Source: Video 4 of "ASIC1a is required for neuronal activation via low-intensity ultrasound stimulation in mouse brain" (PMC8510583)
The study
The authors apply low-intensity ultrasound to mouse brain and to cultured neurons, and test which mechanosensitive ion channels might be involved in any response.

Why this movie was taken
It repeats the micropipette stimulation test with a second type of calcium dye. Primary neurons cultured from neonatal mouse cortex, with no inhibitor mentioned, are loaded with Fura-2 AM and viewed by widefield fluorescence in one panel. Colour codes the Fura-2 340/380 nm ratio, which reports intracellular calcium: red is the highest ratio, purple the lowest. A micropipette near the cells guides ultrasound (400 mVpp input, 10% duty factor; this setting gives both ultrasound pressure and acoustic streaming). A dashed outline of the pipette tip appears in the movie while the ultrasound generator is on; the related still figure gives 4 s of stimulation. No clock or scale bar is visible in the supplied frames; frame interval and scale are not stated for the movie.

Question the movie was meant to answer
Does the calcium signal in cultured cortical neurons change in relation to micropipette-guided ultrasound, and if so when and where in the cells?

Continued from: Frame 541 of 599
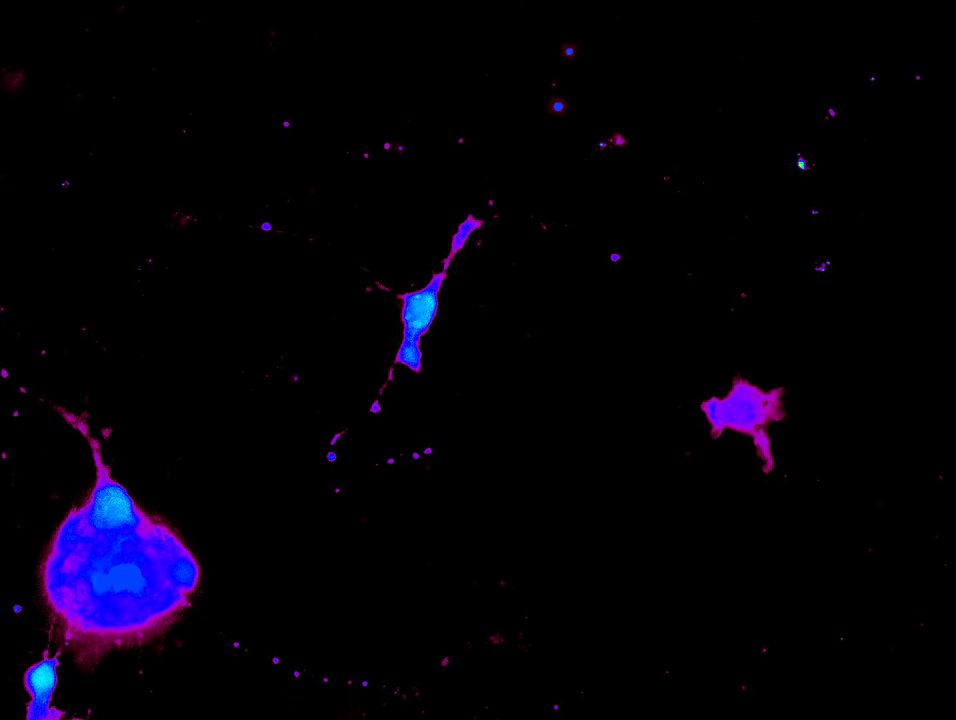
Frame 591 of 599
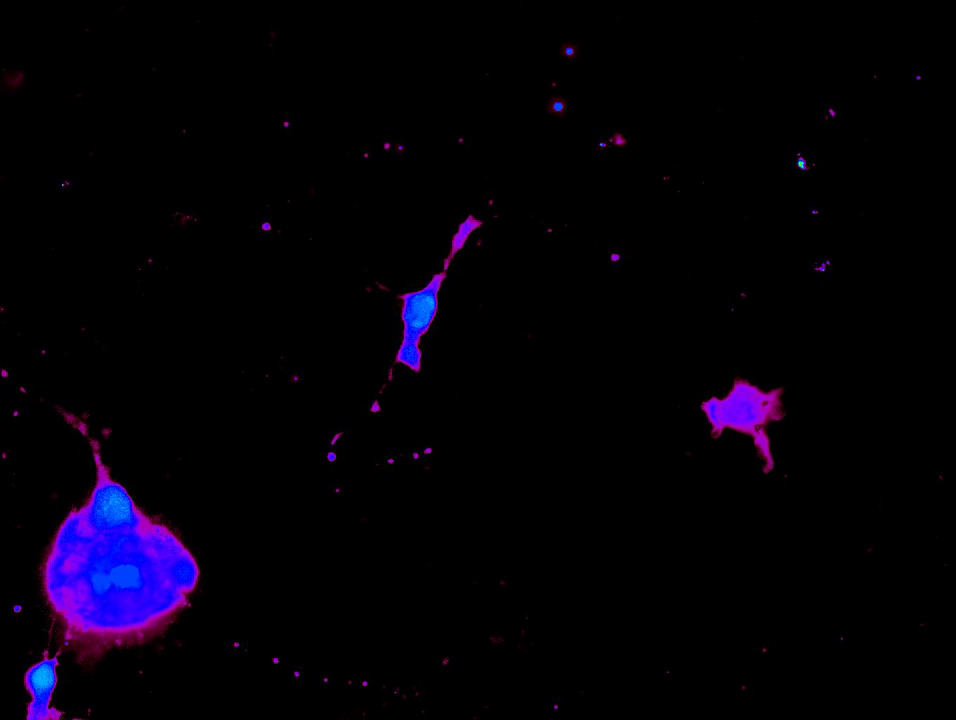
The neurons end the recording quiet, with no delayed calcium wave or overload after ultrasound. Their Fura-2 ratio still slides without levelling off: the central soma and its base lose more of their higher readings, the thick dendrite falls nearly to the bottom of the scale, and the lower-edge neuron and the one beside the flat cell sink in step. The flat cell's probably saturated patch shrinks again, and the stellate cell slips only slightly, so bleaching against a fixed background remains the likeliest cause, though a slow fall in resting calcium is not excluded.

Because this decline began before the stimulus and never stops, pumps probably contributed, but their share cannot be measured here.

The firmest response remains the central neuron's brief somatic rise in the first image with ultrasound on, against a falling baseline. What outlasted the stimulus is weaker evidence: the upper soma returned only to about its earlier level, and the high reading in the base came with a change of shape. Without an inhibitor, the movie cannot say whether force-gated channels, voltage-gated channels or stores supplied the calcium.

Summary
Neurons keep cytosolic calcium low by pumping it out of the cell and into internal stores, so opening channels or releasing stores raises it quickly. Each image is held for ten frames and the outline spans frames 100 to 139, four images; if the figure's 4 s applies, they are about 1 s apart. From frames 1 to 91, the neurons' Fura-2 ratio sank smoothly without spikes. In the first image with ultrasound on, the central neuron reversed this trend: calcium rose modestly across most of its upper soma, including the probable nucleus, while its thick dendrite only stopped declining. By frame 111 its base had merged with a side lobe into a bulb; focal peaks followed from about frame 120 while the upper cytoplasm fell back. Flow was moving tissue, so some peaks may be artefacts. At frame 141 the outline and peaks were gone, and the upper soma was near its pre-stimulus level, with nucleus and base still higher. The neurons then stayed quiet through frame 591, with no wave, rebound or overload. The continuing fall, nearly as fast before the stimulus and shared by cells that barely responded, is mostly probable bleaching or background drift, so recovery cannot be measured.

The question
The movie answers this partly. The central neuron's calcium signal changes with ultrasound: it sinks through frame 91, rises in the upper soma at 101, becomes focal in the lower soma and base by 131, and by 141 is only slightly above its expected drift outside the nucleus and reshaped base. Its dendrite and the lower-edge neuron merely pause their decline. The neuron beside the flat cell shows signal shifting from one side to another, which suggests movement. The stellate cell's outer cytoplasm shows no step, but its core is probably saturated. This is essentially one clear responder to one stimulus, with drift and movement complicating its size, focal pattern and recovery. In a companion recording with pressure-dominant ultrasound, neurons show no rise, while in another, with streaming and a different dye, a soma brightens strongly and lastingly. That fits a role for streaming, but settings and cells differ. Nothing here separates force-gated channels from voltage-gated channels and stores.

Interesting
1. The central neuron's base is reshaped during ultrasound. Its tapering base and separate side lobe become one broad bulb by frame 111, which persists to 591, and fine looped protrusions nearby break up without returning. Flow may have pushed the lobe against the soma and torn the protrusions, or the cytoskeleton may have yielded. The change is clear, its cause uncertain; membrane and actin labels with a flow-only control would test it.

2. The nucleus loses its lower reading. The dark-centred rings in the central and lower-edge neurons begin filling before the stimulus, so uneven bleaching or clipped exposures are likely. Only the central nucleus also steps up as ultrasound starts, which could be nuclear calcium entry, with low confidence. A nuclear calcium sensor and unstimulated controls would help.

3. The flat cell's outer cytoplasm climbs faster during ultrasound and keeps rising afterwards. This could be a slow glial calcium response, but its core, like the stellate cell's, is probably saturated, and the stellate cell's convergence is probably its core coming back within range. Confidence is low. Glial markers and unsaturated raw 340 and 380 nm images would distinguish these.

